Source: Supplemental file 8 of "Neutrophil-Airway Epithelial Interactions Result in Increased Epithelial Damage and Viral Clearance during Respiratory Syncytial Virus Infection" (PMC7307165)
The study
The authors grow primary human nasal airway epithelial cells at air-liquid interface until ciliated, infect them apically with GFP-tagged respiratory syncytial virus (RSV A2) or mock infect them for 24 or 72 h, then add purified human blood neutrophils from other donors to the apical side for 1 or 4 h. They examine the epithelium, its cilia, the virus and the neutrophils.

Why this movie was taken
It is one of eight slow-motion videos of ciliary beating across infection and neutrophil conditions. The file has no descriptive caption; from its position as the last, it is probably RSV-infected for 72 h with neutrophils, but this is unsure. Single greyscale transmitted-light panel, no fluorescent marker shown. The paper's methods give a 20x objective, 37°C and 198 frames per second; the file has 20 frames, and its playback slowing is not stated. No clock or scale bar. In a similar bright-field image, the paper labels ciliated epithelial cells and neutrophils.

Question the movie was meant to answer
What moves in this field, where, and how do any visible cilia beat?

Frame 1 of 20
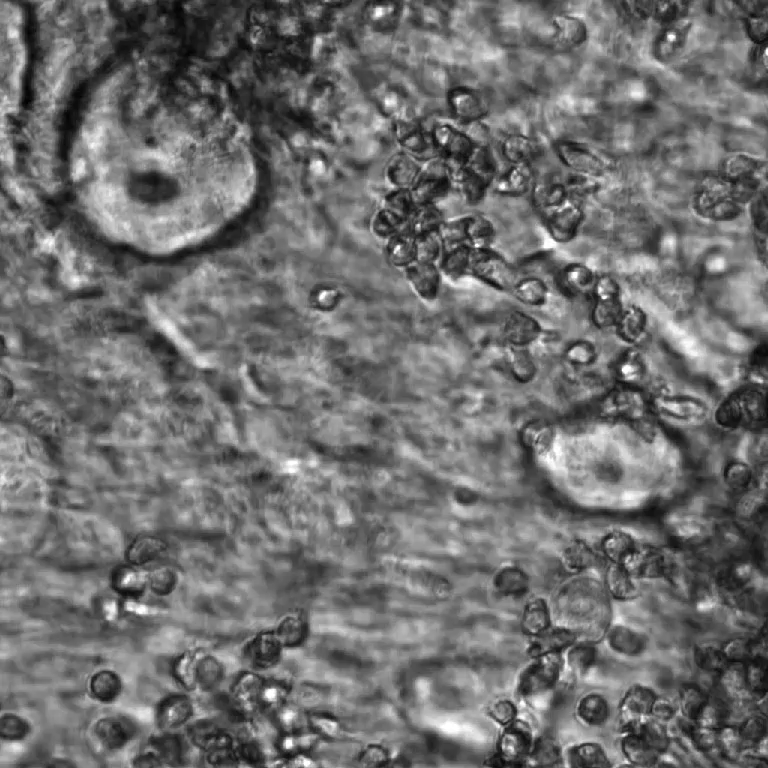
This is a human nasal epithelium grown at air-liquid interface, seen through its apical surface, where ciliated cells stand among secretory cells above basal cells. Each ciliated cell carries many motile cilia. Dynein arms slide the axonemal microtubules to drive a fast power stroke and a slower recovery stroke, and coordinated beating moves mucus across the surface. In other work, RSV mainly infects the ciliated cells, and infection can cost cilia and shed cells. Neutrophils added apically can adhere, cluster and release proteases and oxidants, so the experiment asks what ciliary motion persists; this culture is probably infected for 72 h, with neutrophils.

Many small, rounded cells, probably neutrophils, already lie on the epithelium, singly and in tight clumps. Several are elongated or tapered, which fits polarised, adherent cells, though some could be shed epithelial cells. The clumping suggests cell-cell adhesion or trapping in mucus. The much larger rounded bodies with dark margins may be swellings, cysts or gaps in the epithelium; transmitted light alone cannot decide. Individual cilia are not resolved, and one frame cannot show beating. If these 20 frames are consecutive at 198 per second, they span about 0.1 s, roughly one beat at a typical 10 Hz, and far too brief for neutrophil crawling.

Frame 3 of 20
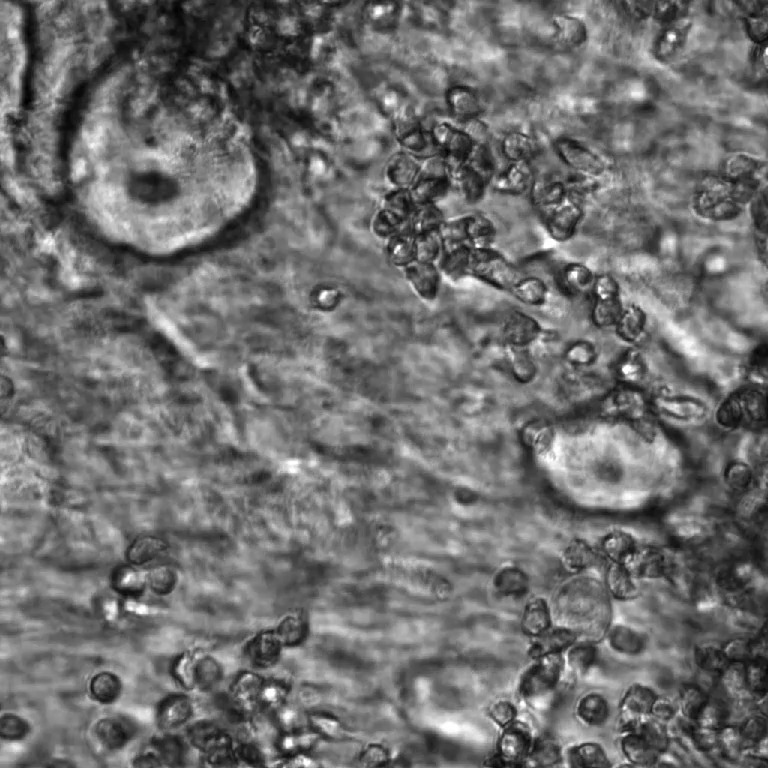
Beating cilia are probably pushing part of the neutrophil cluster. The cell at the top of the cluster moves away from the tapered cell at the far edge by about a tenth of a cell diameter, and its neighbours follow less far. The lone cell beside the cluster barely moves and the large rounded bodies hold still, so this is not stage drift but local pushing by cilia or the fluid they drive. A shift of roughly 1 µm, judged from neutrophil size, in some tens of milliseconds at most is far faster than neutrophil crawling, so the cells are being carried passively.

Below the cluster, the upper cell of a pair swings toward the lone cell in the first half of the interval and comes back in the second. A return this quick is what a reciprocating ciliary drive would give, although one swing cannot establish a rhythm. The cluster keeps its arrangement, so its cells are probably held together by adhesion or mucus. The fine texture of the surrounding epithelium also changes, as it would if unresolved ciliary tufts were moving.

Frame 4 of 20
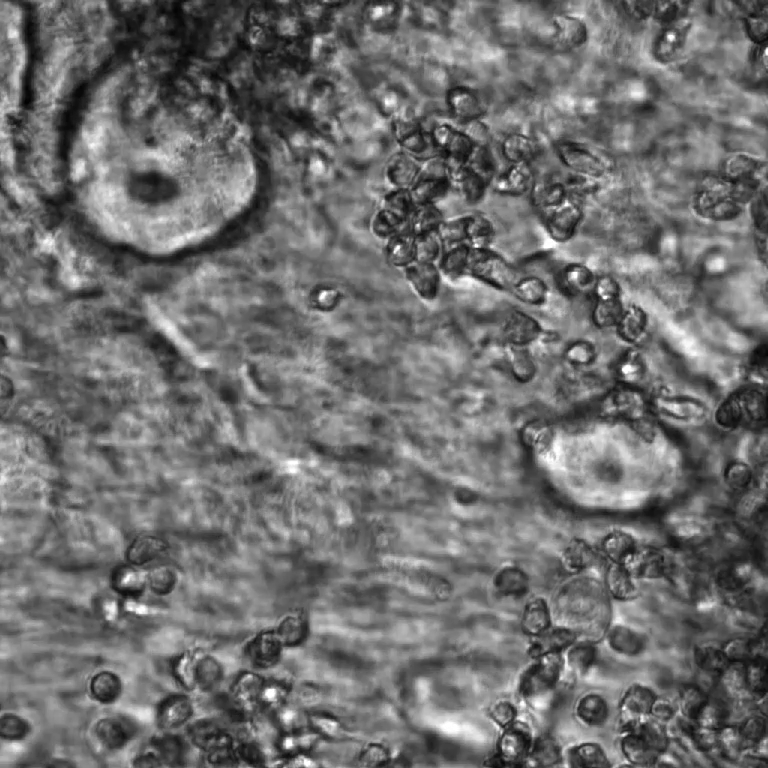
The cluster's topmost neutrophil now swings back toward the tapered cell and the main mass, undoing over half of its previous movement. The tapered cell reverses with it and by a similar distance, each by about 0.06 of a cell diameter. Such a return is what cilia rocking the cells, or fluid swinging above them, would produce, and it weighs against steady drift.

The cluster's lower edge also moves, but differently. The elongated cell there slides back toward the packed mass by about 0.05 of a diameter, and the cells above it follow less far. The most tightly packed cells shift least, as expected if adhesion or mucus restrains them, or if they lie over less active cilia. The lone cell moves only slightly and the large rounded bodies hold still.

No cell visibly changes shape or neighbours, which again fits passive movement. The fine epithelial texture changes too, but without resolved cilia it is only indirect evidence of beating, and one return does not give a rhythm.

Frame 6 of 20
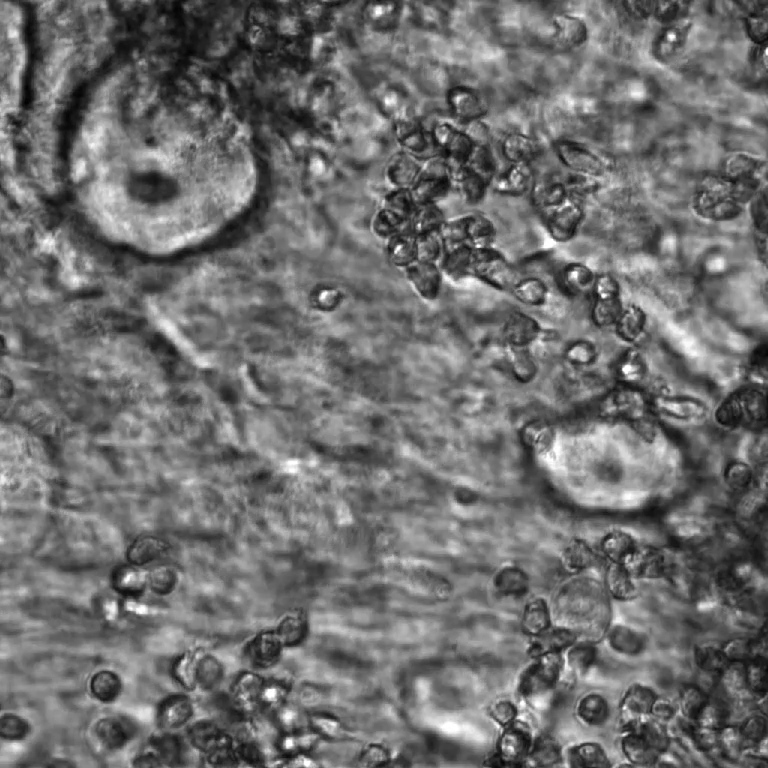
Different parts of the cluster are now at different points of their rocking, so the push from cilia or their fluid is probably not the same everywhere. The topmost cell and the tapered cell go on together to the end of their swing at mid-interval and then turn back. The elongated cell at the cluster's lower edge instead moves steadily toward the rounded end cell of that arm, by about 0.06 of a diameter. Its outline keeps its shape, so it is being displaced and not actively reshaping.

The upper cell of the pair below the cluster swings toward the lone cell a second time and again comes back within the interval. Stage drift or one uniform current could not give these differing movements. Separate ciliary patches, or cells tethered differently over the same cilia, could.

Contacts persist, consistent with adhesion or mucus holding the group together. The large rounded bodies stay still and no neutrophil visibly crawls.

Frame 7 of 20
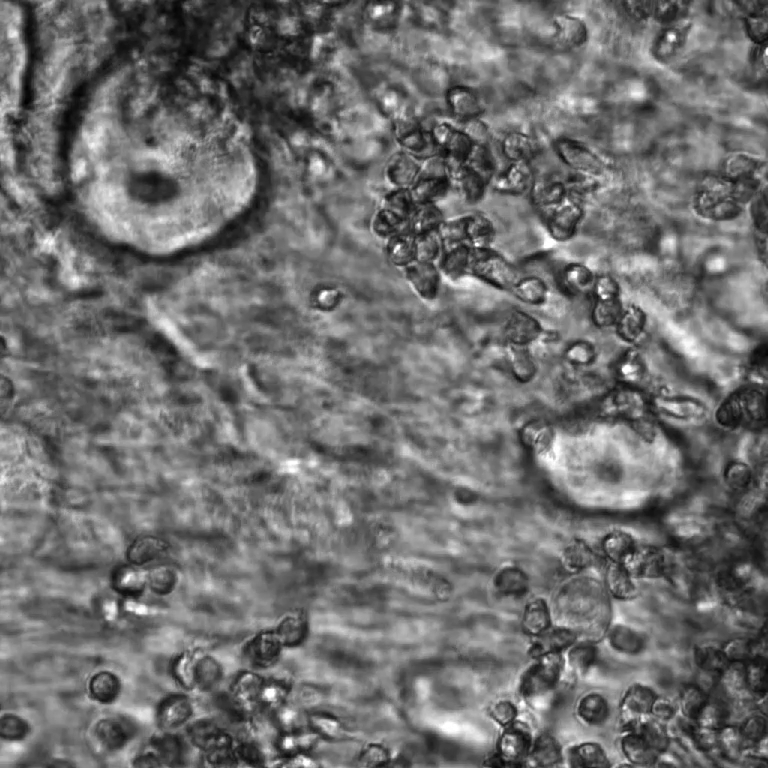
The topmost neutrophil swings away from the tapered cell again and returns almost exactly to where it lay in frame 3; the tapered cell reverses with it. The fine epithelial texture as a whole also looks more like frame 3 than like the frames between. Cells and surface are therefore repeating a cycle of about four frames, as regularly beating cilia would make them do. Random jostling or steady drift would not bring both back together.

The elongated cell at the cluster's lower edge also swings back toward the packed mass, by about 0.06 of a diameter. The upper cell of the pair below the cluster moves the other way, away from the lone cell, so it follows a different timing. These are displacements of whole cells with contacts kept; nothing here requires active reshaping by neutrophil actin.

The lone cell barely moves and the large rounded bodies stay still, so the stage is not the source. One repeat makes a cycle likely, but a beat frequency needs the true frame interval.

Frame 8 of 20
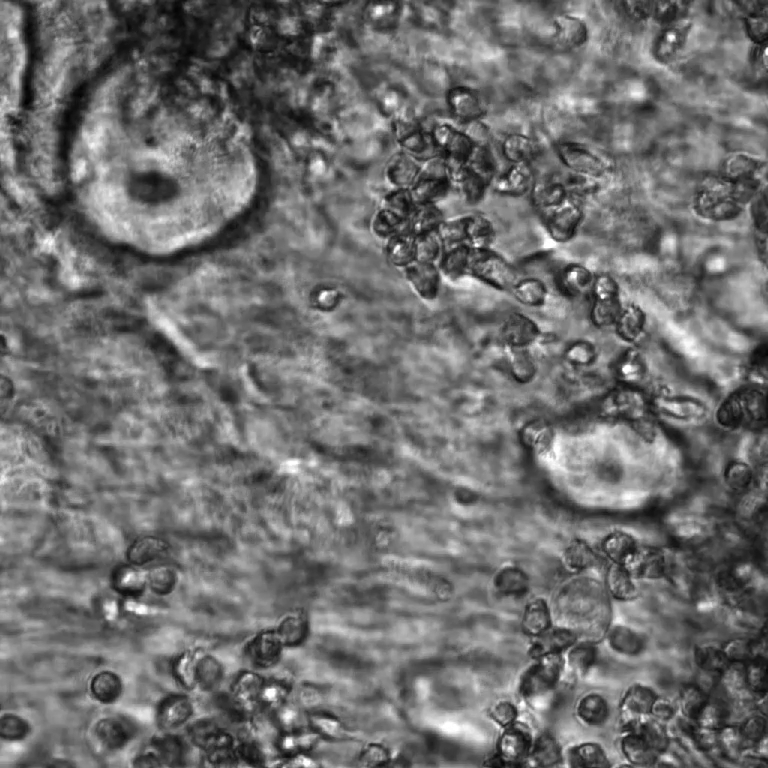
Cilia, or the fluid they drive, now rock nearly all the loosely held neutrophils at once. The largest swing is below the cluster, where the upper cell of the pair moves toward the lone cell by about a tenth of a diameter. It was also there in frames 2 and 5, so it repeats every three frames. The topmost cell and the tapered cell swing back as well, keeping to their slower repeat of about four frames. Two rhythms so close together suggest that separate ciliary patches beat at different rates, and vibration of the stage or dish would not produce them. The pair's lower cell follows only a little, so its contact is flexible, probably cell-cell adhesion or mucus.

The fine epithelial texture beside the cluster changes strongly while the large rounded bodies hold still, consistent with unresolved cilia beating there.

In a related nasal culture infected with RSV for 72 h, cilia beat at about 13 to 15 Hz (PMC7406857). Cycles of three or four frames at 198 per second would be 50 to 66 Hz, so the file probably keeps only some of the recorded frames. The main mass keeps its contacts and no neutrophil visibly crawls.

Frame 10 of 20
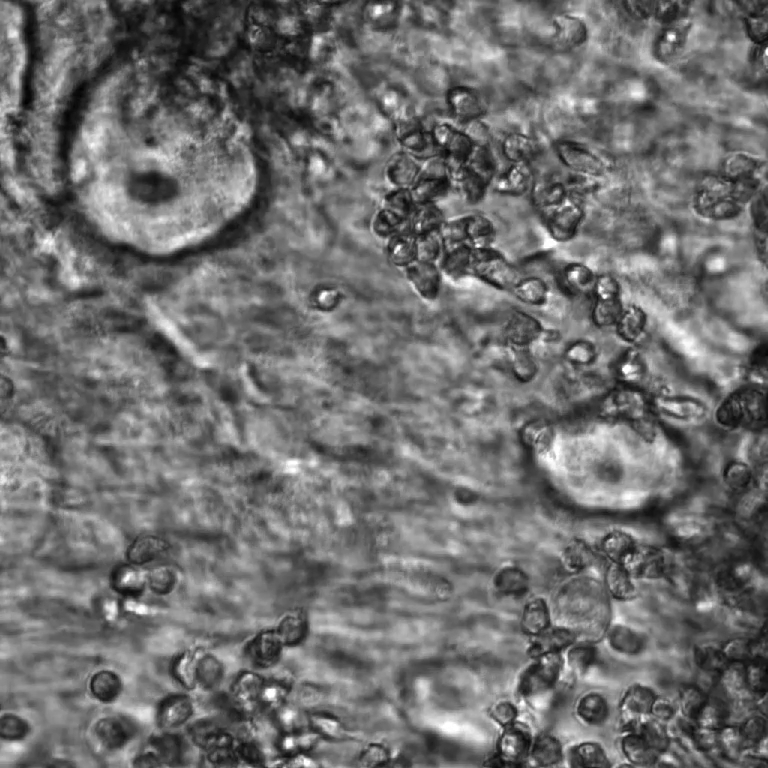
Cilia, or the fluid they drive, now push several neutrophils below the cluster the same way. The upper cell of the pair shifts away from the lone cell by about a tenth of a diameter, and the lower cell, the nearest chain cells and the end cell of the cluster's lower arm go with it by smaller amounts. The elongated cell in that arm moves toward its end cell too. One active ciliary patch could push all of these, or a shared mucus strand could pass the push along. The lower cell of the pair covers less ground than its partner, as a flexible tether would allow.

The topmost cell and the tapered cell end near where they began only because they reach the end of their swing at mid-interval and turn back. The upper and lower parts of the cluster therefore remain out of step.

The epithelial texture at the far edge, level with the smaller large rounded body, also changes, which fits unresolved cilia beating there. The large bodies themselves hold still.

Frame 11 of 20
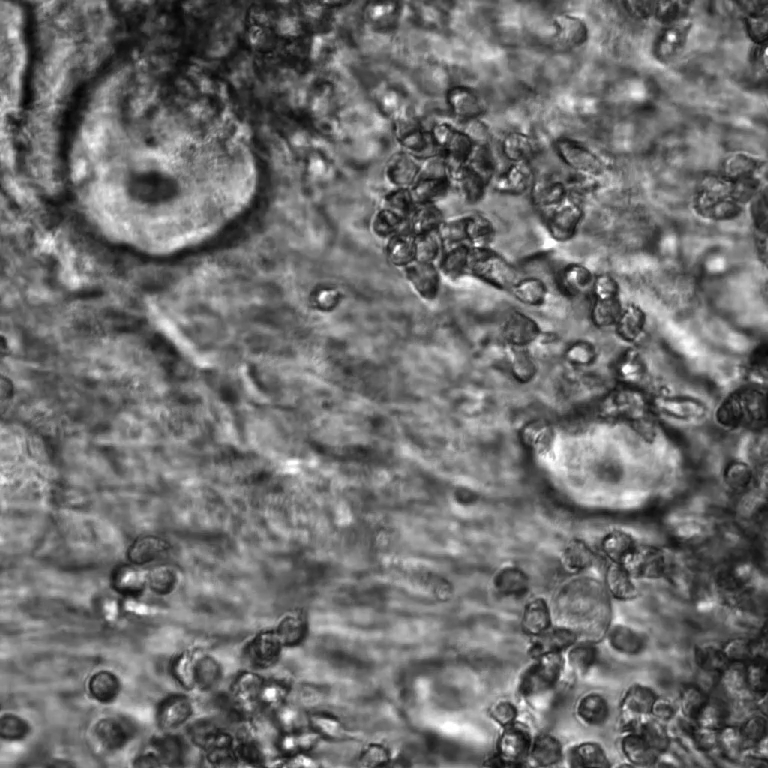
Cilia, or the fluid they drive, rock the neutrophils back toward the lone cell across most of the field. Below the cluster, the upper cell of the pair, the end cell of the lower arm and the nearest chain cells return by 0.04 to 0.08 of a diameter, partly undoing the last push. The pair's upper cell again reverses three frames after its last swing this way. The elongated cell slides back toward the packed mass.

The topmost cell and the tapered cell also reach the far end of their swing, where they were in frames 3 and 7. That second repeat makes a steady four-frame rhythm at the upper edge likely, as continuous ciliary beating would give. An isolated round cell below the distant trio of neutrophils shifts the same way too, so the motion is not confined to the main cluster.

The lower cell of the pair follows by about a third as far as its partner, consistent with a flexible link of adhesion or mucus. The lone cell and large rounded bodies stay nearly still, and no neutrophil visibly crawls or changes neighbours.

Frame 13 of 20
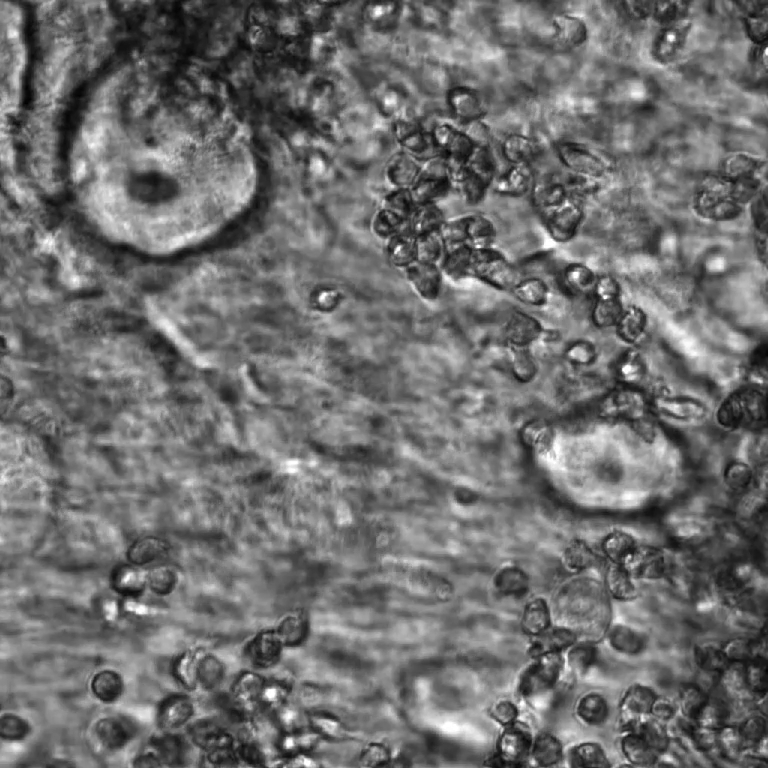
Cilia, or the fluid they drive, push loosely held neutrophils all over the field away from the lone cell, mostly late in the interval. The upper cell of the pair, the end cell of the lower arm, the elongated cell and the nearest chain cells move by 0.05 to 0.07 of a diameter. The topmost cell swings toward the tapered cell. The isolated round cell below the trio makes the largest move, about a tenth of a diameter, and a rounded cell near it follows.

This common direction need not mean that distant cilia beat in phase. The pair has been repeating every three frames and the upper edge every four, so cycles of different length will coincide from time to time, and this is probably such a moment.

The lone cell and large rounded bodies stay still, so the stage has not drifted. Different rhythms in neighbouring cells also make a single vibration of the fluid layer an unlikely cause. Cilia beating at unequal rates in separate patches explain both the shared push now and the mismatch before.

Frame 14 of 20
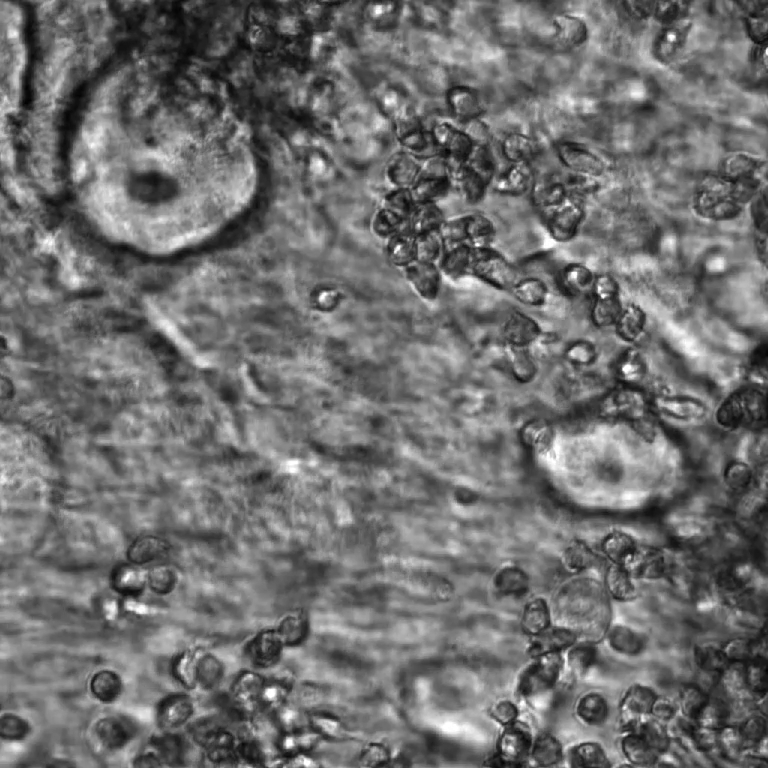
The rocking neutrophils reverse together. The upper cell of the pair, the nearest chain cells, the elongated cell and the end cell of the lower arm edge back toward the lone cell, each by less than about a tenth of a cell diameter. The topmost cell swings away from the tapered cell, and the isolated round cell below the trio shifts back as well. Cilia or the fluid they drive probably supply both directions of the push, and adhesion or mucus keeps each cell near the same place.

The shared reversal follows from the shared extreme in the last frame, where the three-frame and four-frame rhythms coincided. It does not by itself show that distant patches are coupled by one sheet of fluid or mucus.

The lower partner of the pair, the lone cell and the large rounded bodies barely move. No neutrophil changes contacts, and the power and recovery strokes of the cilia remain unresolved.

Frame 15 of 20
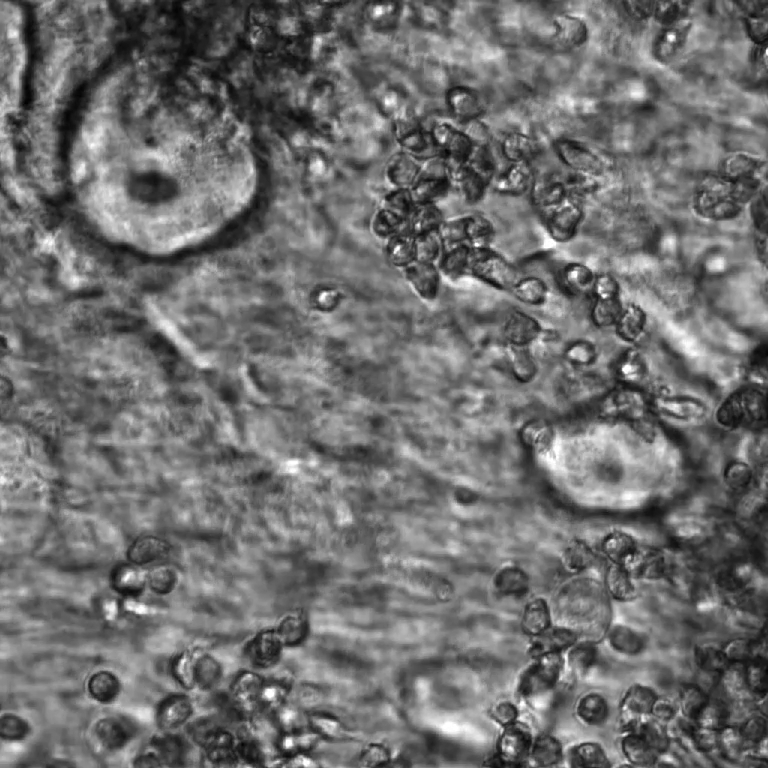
The isolated round cell below the small trio of neutrophils completes a swing away from its neighbours, moving a further 0.07 of its diameter, and a rounded cell near it goes the same way. Cilia or the fluid they drive are therefore probably rocking this distant group with about the same four-frame rhythm as the cluster's upper edge. The tapered cell at that edge also moves on in its cycle, away from the main mass, while keeping its shape.

Unresolved cilia are probably moving in the largely neutrophil-free epithelium beside the trio, where fine texture is rearranged between the trio and the larger bodies. The three cells keep their contacts and barely move over this interval, so the stage is not the cause. They may be anchored by adhesion or mucus, or may sit over weakly beating cilia.

The upper cell of the pair does not pause: it has already turned and moves away from the lone cell again, as its faster three-frame rhythm would predict. No stroke direction can be read.

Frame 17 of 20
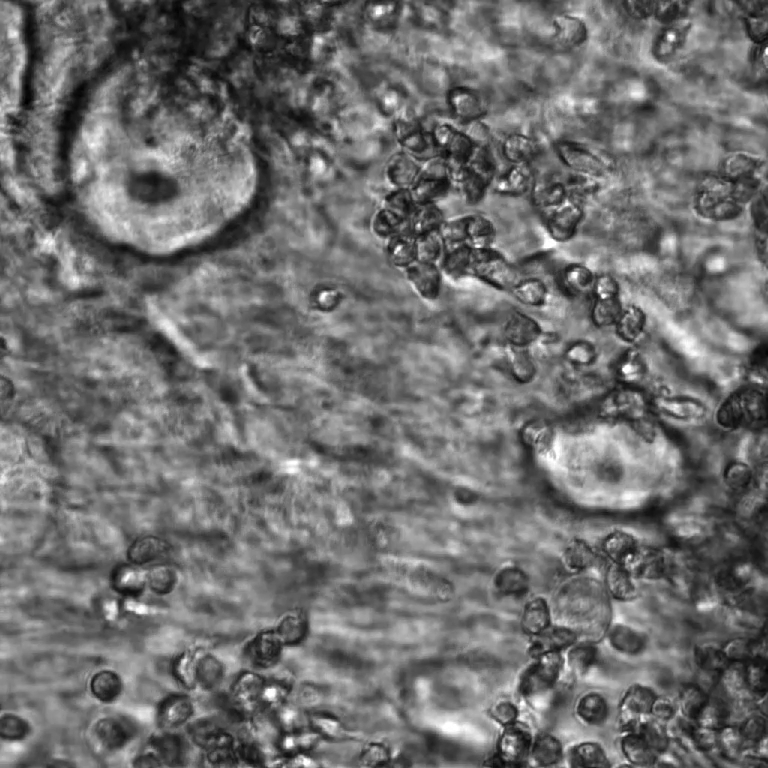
The isolated round cell below the trio moves back toward its neighbours by about 0.07 of its diameter, almost entirely in the second half of the interval, and the rounded cell near it follows. In the main cluster, the topmost cell swings toward the tapered cell and the elongated cell slides toward the end of the lower arm. All of these are the next half of swings already seen, so cilia or the fluid they drive probably keep up a regular push.

The upper cell of the pair ends where it started, but only because it has moved away from the lone cell and come back within the interval. It still cycles faster than the cluster's upper edge, which fits neighbouring ciliary patches beating at different rates.

Unresolved cilia are probably still moving beneath the open epithelium beside the trio, where fine grain rearranges again. The trio keeps its contacts and the large rounded bodies hold still. Adhesion or mucus probably restrains the neutrophils, and no power or recovery stroke can be distinguished.

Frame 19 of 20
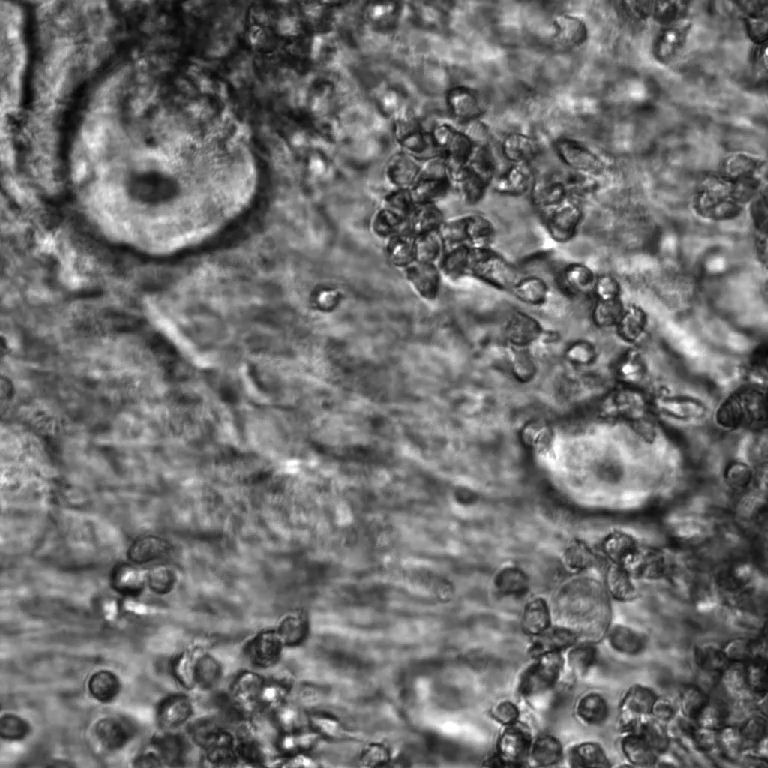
The isolated round cell below the trio of neutrophils drifts slightly further toward its neighbours, then recoils by nearly a tenth of its diameter in the second half of the interval, back to about its frame 15 position. It is probably being rocked by cilia or the fluid they drive. A neutrophil without visible partners can therefore oscillate, so cell-cell adhesion is not needed to bring it back; mucus, epithelial contact or reversing fluid could.

In the main cluster, the topmost cell swings away from the tapered cell, and the tapered cell moves with it. The upper cell of the pair and the nearest chain cells do the opposite and move away from the lone cell, by up to about 0.05 of a diameter. The upper edge and the cells below it are again out of step, as separate ciliary patches with unequal rates would be.

Fine, hair-like texture changes strongly at the rounded body on the epithelial edge beside the trio. This is probably a partly resolved ciliary tuft, although moving mucus remains possible and no stroke direction can be read.

